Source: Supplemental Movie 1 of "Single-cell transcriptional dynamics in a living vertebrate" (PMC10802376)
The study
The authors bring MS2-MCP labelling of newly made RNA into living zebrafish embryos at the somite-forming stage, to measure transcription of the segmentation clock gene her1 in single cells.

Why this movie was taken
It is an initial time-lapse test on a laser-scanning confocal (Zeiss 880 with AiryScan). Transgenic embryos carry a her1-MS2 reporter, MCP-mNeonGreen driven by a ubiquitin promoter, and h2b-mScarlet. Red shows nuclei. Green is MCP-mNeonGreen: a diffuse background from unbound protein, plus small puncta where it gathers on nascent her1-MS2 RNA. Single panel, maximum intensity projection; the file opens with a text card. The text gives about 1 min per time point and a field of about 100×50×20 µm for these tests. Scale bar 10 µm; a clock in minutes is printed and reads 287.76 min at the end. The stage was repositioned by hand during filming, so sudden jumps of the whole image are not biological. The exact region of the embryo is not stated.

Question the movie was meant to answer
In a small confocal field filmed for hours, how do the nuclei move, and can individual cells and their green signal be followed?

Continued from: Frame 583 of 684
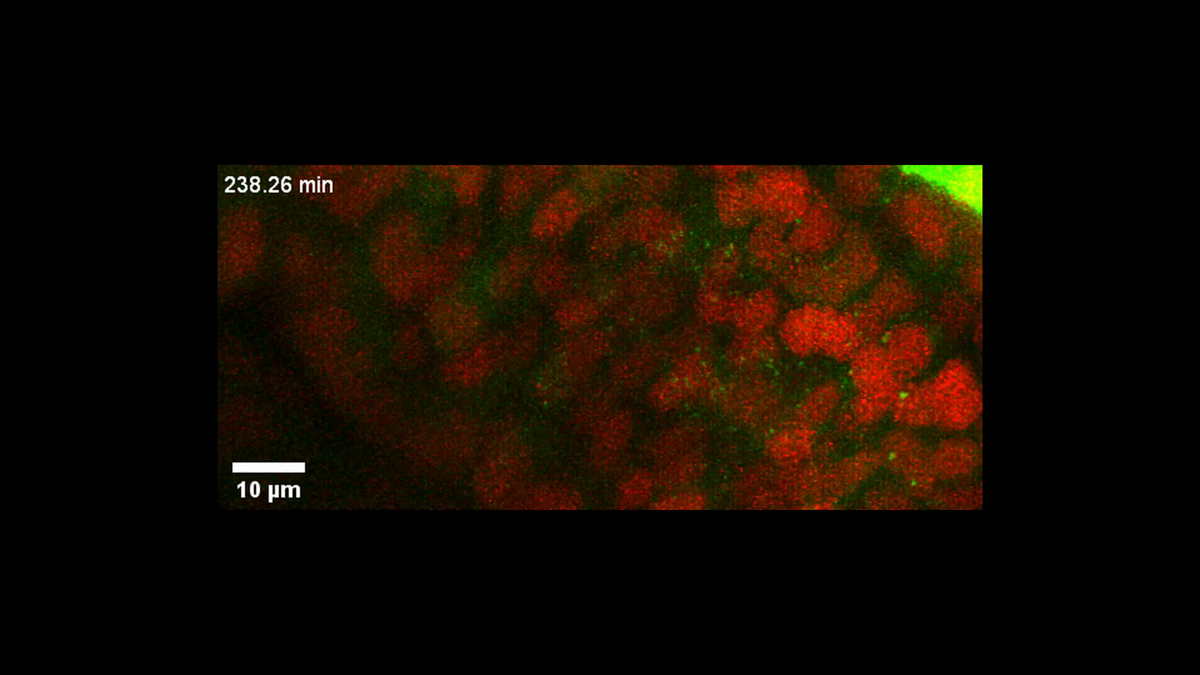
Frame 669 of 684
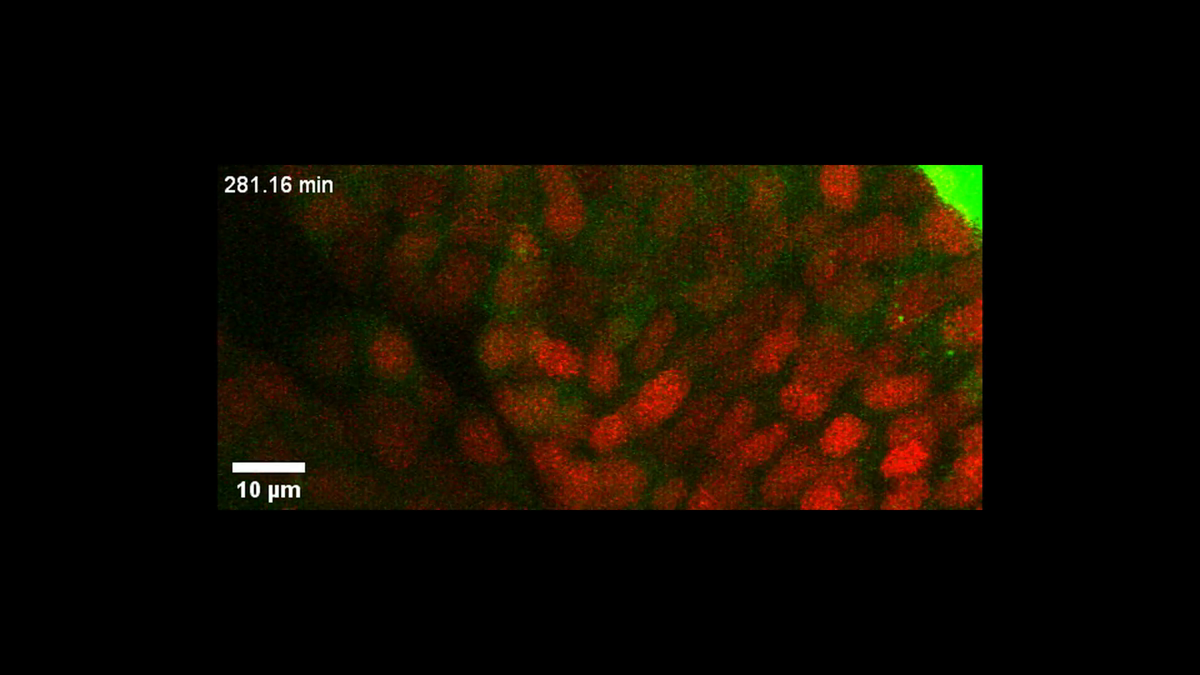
Most inner cells fall silent for her1, but two neighbours still complete a staggered burst. From 245.5 min the same landmark nuclei remain in view. On the skin-facing side, one cell carries an MCP punctum from about 243 to 258 min; another, about 10 µm away, switches on at about 246, peaks near 259 and is off by 263. Bursts of 15–17 min with a few minutes' lag resemble the earlier ones and fit two cells sharing a clock phase, ended by Her1/Her7 repression. The landmark nuclei around them lack sustained puncta, and small spots beside two of them are gone by 253.4, so the specks near 235 min probably did not herald a tissue-wide pulse. After 263 min no strong burst appears, only fine specks near the skin-facing edge from about 272 min and a clearer spot at 281.2. Many cells may be near the end of oscillation, though bleaching or depth loss could also hide activity.

Meanwhile the cleft sharpens into a dark, nucleus-poor gap bordered by a row of rounded cells. Probable facing nuclei separate from about 9 to 14 µm by 267 min, then hold that spacing. This could be tissue separation or a forming somite border; the region is unstated, and changed depth may exaggerate it.

Landmark nuclei travel about 11–16 µm in near unison after 253 min, so neighbourhoods largely hold, while one near-skin cell closes its gap with the skin, suggesting slip there.

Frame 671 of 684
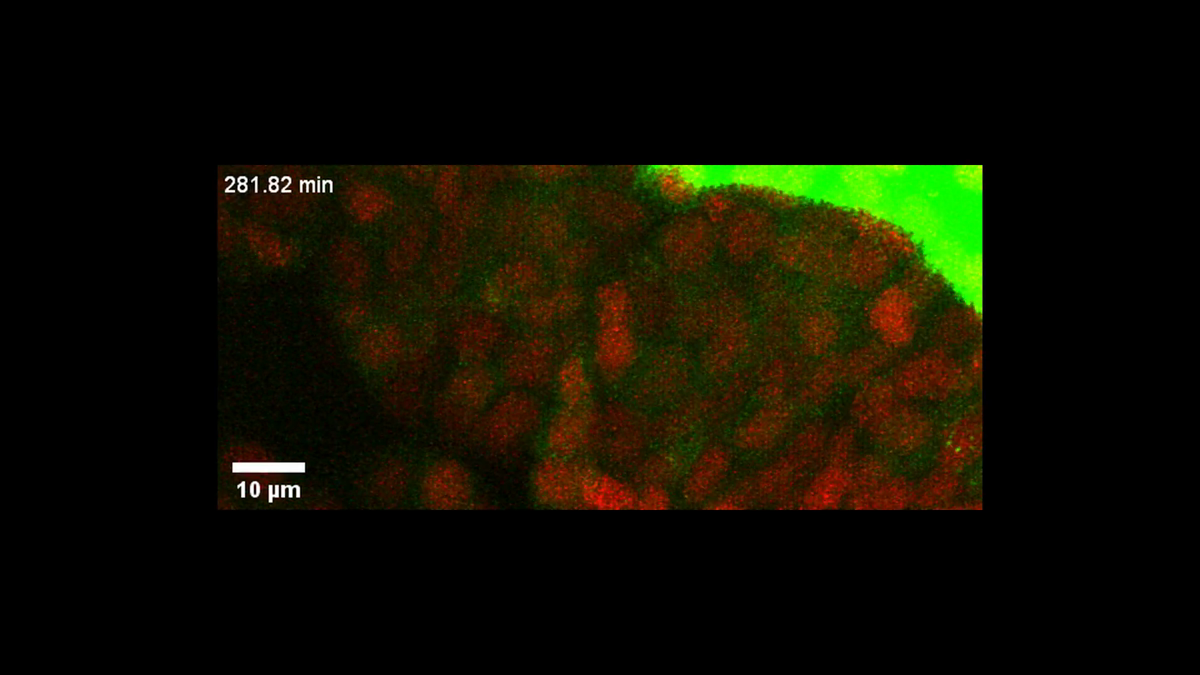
The inner cells stay mostly silent for her1, and the system itself barely changes in these 40 seconds. The skin, the elongated nuclei and the cells on both sides of the cleft all move about 20 µm together with their spacing intact, so this is a stage correction. Unlike some earlier ones, it leaves the same nuclei recognisable.

The MCP specks a few rows beneath the skin travel with their neighbouring cells, so they belong to that tissue. They now appear as a small cluster near the edge of view rather than one dominant punctum. Several specks so close together are more than one reporter locus would give, so released RNA or aggregates remain possible alongside a weak burst.

Newly exposed cells under the curved skin border have well-sampled nuclei but no convincing puncta, which extends the low her1 state to more cells. The nuclei facing each other across the cleft stay about 14 µm apart, supporting a stable tissue boundary.

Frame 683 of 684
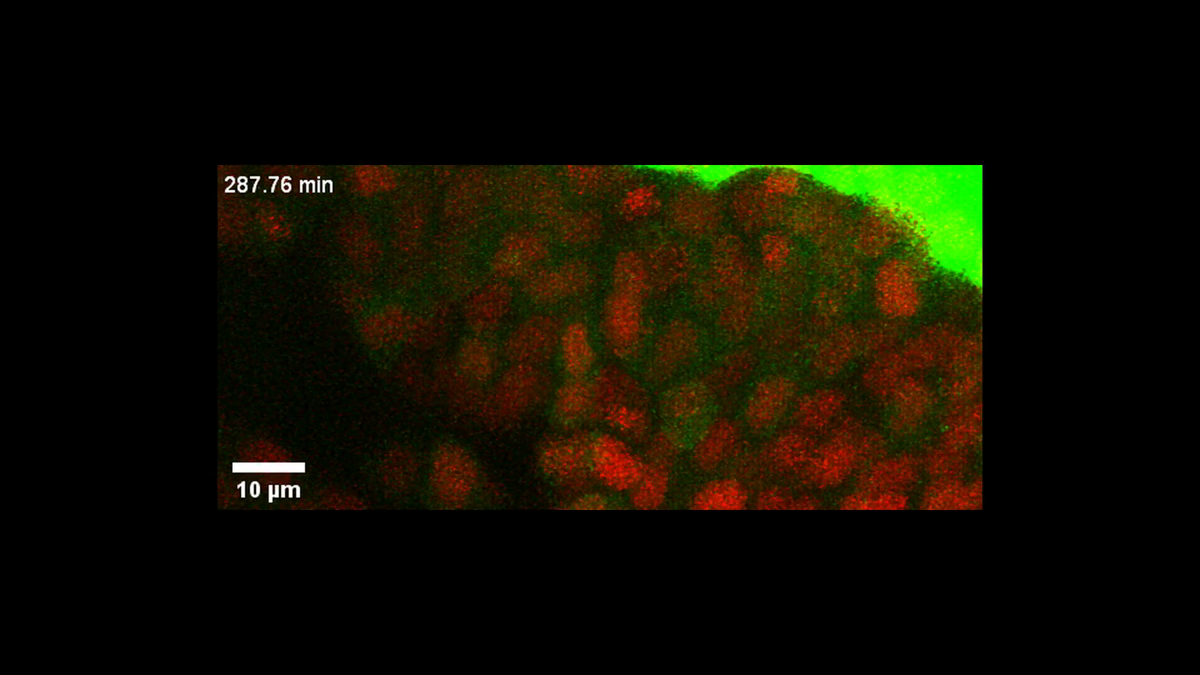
The inner cells end the recording in a low her1 state. The small MCP cluster a few rows beneath the skin fades from 283.8 min and is barely detectable by 287.1, although its neighbouring cells stay in view. That would fit a weak burst ending under Her1/Her7 repression, but MCP aggregates or released RNA leaving the sampled depth would look the same. No new nucleus gains a convincing punctum. One rounded cell near the cleft shows more diffuse MCP, which is not evidence of transcription.

The tissue drifts gradually rather than jumping. The bright nucleus under the skin, inner cells and the elongated deep nuclei advance about 3–4 µm together, and a nucleus across the cleft moves nearly as far, about 3 µm, so the two sides show no clear slip now. A few small H2B-bright nuclei appear near the skin, probably through changed depth; none forms a clear metaphase plate.

Most cells could thus be followed through one pulse at best before refocusing ended the track. The main exception is the pair of probable daughters from the early division, which stayed recognisable for nearly two hours and fired together late in that time.

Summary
Inner cells beneath the embryo's skin, probably presomitic mesoderm, transcribe her1 in pulses. In other work, Her1/Her7 repression and decay drive this clock, and Delta-Notch aligns neighbours. Here, MCP puncta report nascent her1 RNA; this movie does not measure repressor or Notch signalling.

Two nearby nuclei switch on at about 4 min, a third at 8, and all are nearly off by 22. Adjacent cells fire with staggered peaks between about 37 and 57 min. From about 92 to 129 min several cells fire in overlapping bursts, including two probable sister cells together at 111–123 min. A stronger shared pulse peaks near 152–158 min, and one doubly active nucleus loses its puncta between 163 and 176. Three cells under the skin switch on between 198.7 and 204.6 min and are nearly off by 222. Two neighbours fire in turn between about 243 and 263 min; afterwards only weak or isolated spots remain, so oscillation may be ending, although bleaching or depth could contribute.

Early on, one cell probably divides. Near-skin cells slide past deeper ones for a time, and from 188 min a nucleus-poor cleft marks a probable tissue boundary.

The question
The movie answers this partly. Nuclei mostly drift together with neighbours intact, but between 49.5 and 68 min one near-skin nucleus probably passes deeper cells at a little over 1 µm/min (frames 201–287). At 224–228 min the skin and inner cells move together and the tissue beyond the cleft lags by about 2 µm (551–561). Jumps of about 7–20 µm that preserve nuclear spacing are stage corrections (199–201, 443–445, 515–517, 669–671).

Cells and puncta can be followed for tens of minutes, most clearly through a complete on-off pulse at 198.7–222.4 min (within frames 445–551). The longest tracks are the two probable daughters of the early division, recognisable from about 13 to 131 min (101–373): one fires at 24–37 min, and both fire at 111–123 min. Those bursts are some 85 min apart with only weak flickers between, so the clock period is not measured. Some corrections replace all recognisable nuclei (561–563, 581–583) or leave only a few that match (429–431), breaking identity.

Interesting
First, the probable sister cells fire together about 110 min after metaphase, following more than 30 min of shared silence. They may inherit a common clock phase, or simply be near neighbours coupled by Delta-Notch. Confidence is high for the joint firing, moderate for sisterhood and low for cause. Tracking many sister and non-sister pairs at equal distance, with and without Notch signalling, would separate these.

Second, two puncta in what looks like one nucleus fade unequally at 163–176 min. Separate reporter copies may share repressor levels but initiate independently. Confidence is moderate, because sister loci or overlapping nuclei remain possible. Three-dimensional imaging of embryos with one or two reporter copies, with a DNA-locus label, would test this.

Third, fine MCP specks lie between well-sampled nuclei at about 231–238 min. They could be released her1-MS2 RNA or MCP aggregates. Confidence is low. MCP-only embryos lacking the MS2 reporter would reveal aggregates, and single-molecule FISH with a membrane marker would show whether the specks contain RNA and where it lies.

